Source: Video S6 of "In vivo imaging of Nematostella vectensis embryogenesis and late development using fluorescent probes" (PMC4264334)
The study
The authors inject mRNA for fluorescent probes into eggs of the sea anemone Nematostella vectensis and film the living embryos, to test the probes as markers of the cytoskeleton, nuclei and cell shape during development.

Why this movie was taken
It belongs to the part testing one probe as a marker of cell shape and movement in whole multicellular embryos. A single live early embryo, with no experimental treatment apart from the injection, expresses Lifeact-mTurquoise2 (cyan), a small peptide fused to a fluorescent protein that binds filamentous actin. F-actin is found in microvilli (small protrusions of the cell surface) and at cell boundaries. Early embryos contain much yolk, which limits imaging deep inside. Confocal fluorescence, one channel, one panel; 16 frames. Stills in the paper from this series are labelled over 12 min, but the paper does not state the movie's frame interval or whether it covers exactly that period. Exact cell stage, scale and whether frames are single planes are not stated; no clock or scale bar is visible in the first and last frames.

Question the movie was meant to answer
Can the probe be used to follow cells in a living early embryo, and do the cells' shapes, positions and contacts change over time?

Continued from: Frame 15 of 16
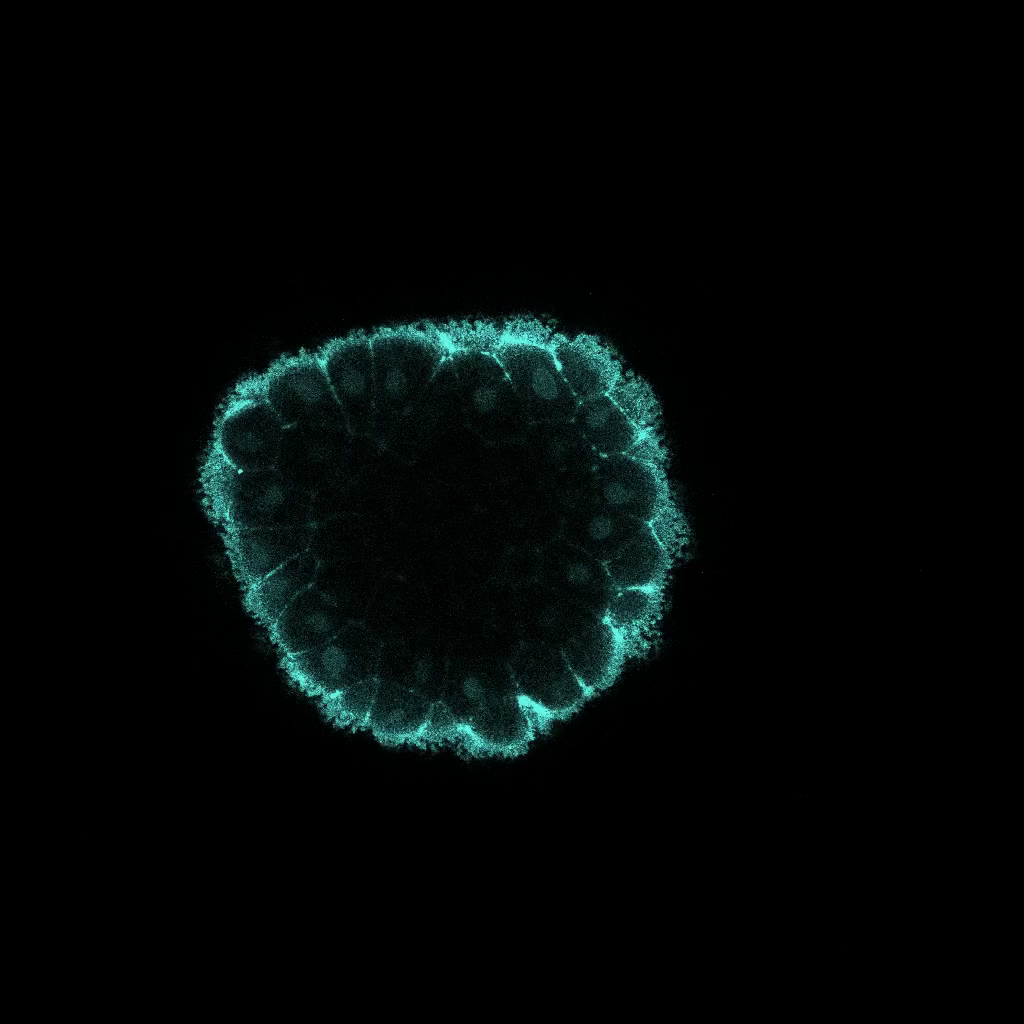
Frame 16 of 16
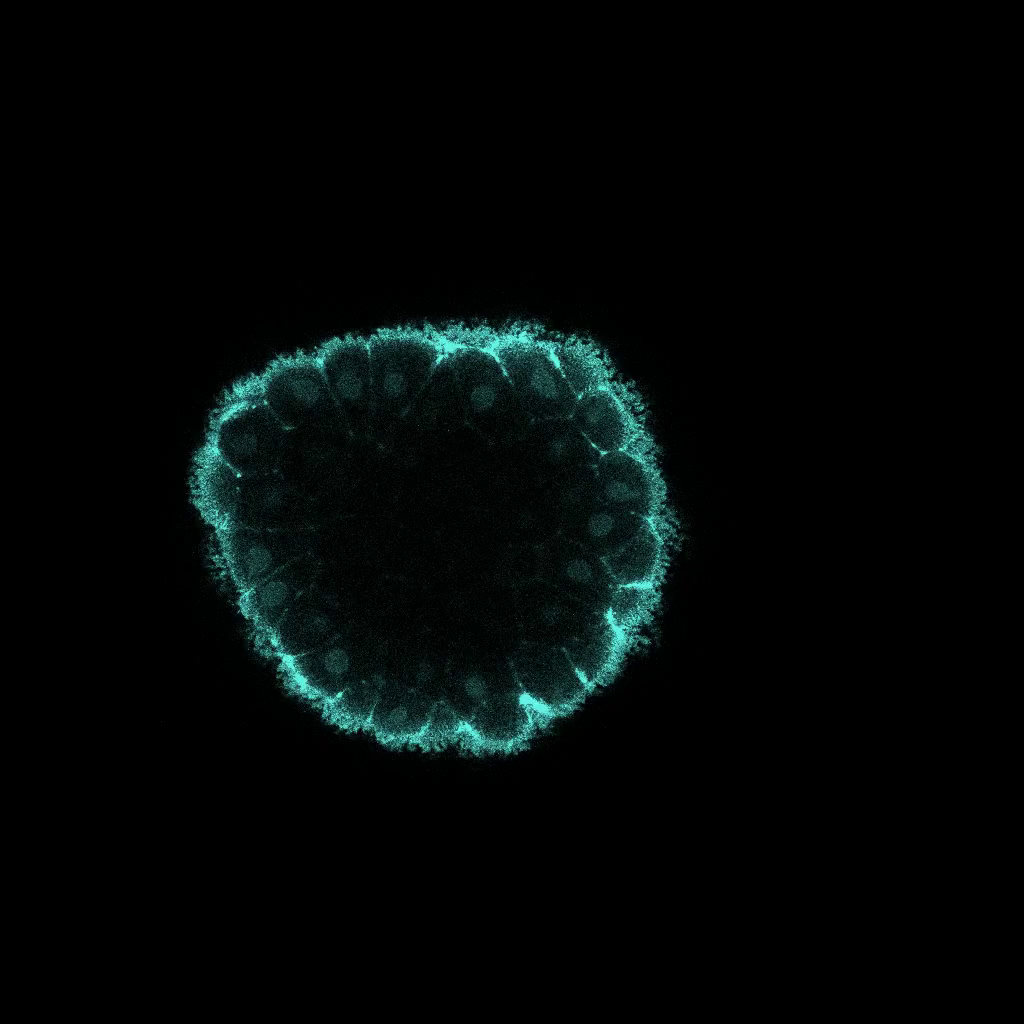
The blastomeres stay tightly joined while the embryo probably keeps tilting through the section. On the upper right, the outermost cap almost disappears, leaving the cell beneath it as a rounded profile with its own microvillar border, while its upper neighbour becomes largely a cap. The small lower-right cell is now mostly microvillar surface. On the opposite side, the cap below the arm's tip begins to open into a darker profile, the rise into view that was missing in the last interval, which strengthens the case for tilting or rolling.

Nuclei sharpen in two left-flank cells and the upper row, including the heart-shaped pair, while one nearby fades, as expected when the section shifts. None visibly crumples, breaks down or divides, so interphase probably continues.

Overall, Lifeact follows outer cells and their contacts well. The early closing of gaps is the best evidence for active compaction. The sectioned area has fallen by about a quarter, mostly by frame 7, and indentations in the outline were nearly gone by frame 11; changes after that mostly reflect a shifting section, and deep contacts remain unresolved.

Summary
The embryo goes from a loose, lobed cluster of blastomeres to a compact, nearly round body. Cell contacts probably spread through adhesion while cortical actomyosin tension draws the surface smooth. No clock is shown; the paper's stills span 12 min, but that may not match the movie, so times are frame numbers.

In frame 1, gaps separate some cells and arms protrude; the section fills about 80% of its convex outline. By frame 5, right-hand gaps have closed and left-arm cells have joined the flank. By frame 9 the section fills 95%, and by 11–16, at 97–98%, even the left arm's tip lies within a continuous ring of outer cells around a dark interior. The sectioned area falls by a quarter, most of it by frame 7.

Two processes overlap. Gap closure and rounding on nearly every side show compaction, which dominates to about frame 7 and continues to about 11. Cells also leave the section on the right and enter it on the left throughout, probably by tilting, and this accounts for most later change. Nuclei are barely hinted at in frame 1, appear in central cells by 2–3, and are distinct in many cells by 16. No cell clearly divides, consistent with interphase after a recent cleavage.

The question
The movie answers partly. Lifeact-mTurquoise2 clearly outlines outer cells and their contacts, and some, such as the left-arm tip cell and the notched pair near it, can be followed through the whole movie. Contacts tighten and cells become more wedge-shaped between frames 1 and 9, and the left-arm tip cell becomes enclosed by neighbours between 9 and 16. Shapes, positions and contacts therefore do change over time.

Many individual changes are uncertain because cells tilt, sink or roll through the section. Central boundaries visible in frame 1 are largely lost by 3–5, so deep cells cannot be followed, and contact formation there cannot be assessed.

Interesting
1. Nuclei emerge as the embryo compacts (frames 1, 3, 5), first in central cells and later in the left arm. One upper nucleus that stays in the section roughly triples in sectioned area between frames 5 and 15. Nuclear re-formation and growth after mitosis might coincide with tightening, as known cell-cycle-linked compaction would predict. Moderately confident, because another embryo with this probe shows pale nuclei in interphase and dark, nucleus-free cells in mitosis; the changing section could also reveal or enlarge nuclei. Test: co-express a histone marker and take fast z-stacks through several cycles, then delay mitosis.

2. The microvillar border looks denser and more continuous as free surfaces flatten (frames 1, 16). Microvilli might store membrane when exposed area shrinks. Low to moderate confidence, since grazing sections or rising probe expression could thicken it. Test: measure microvillar density and exposed area in 3D with a membrane marker, while blocking contractility.

3. A rounded lower-right cell has short actin-lined ingrowths from opposite sides in frame 1; they still do not meet in frame 9, and a complete partition is present in 10–11. This could be a slow furrow that closes only after a nucleus has re-formed. Low confidence, because an existing contact could have entered the section: the notched left pair loses and regains its boundary (frames 1, 3, 13), which is best explained that way. Test: image membrane, myosin and chromosomes in 3D from anaphase onward.

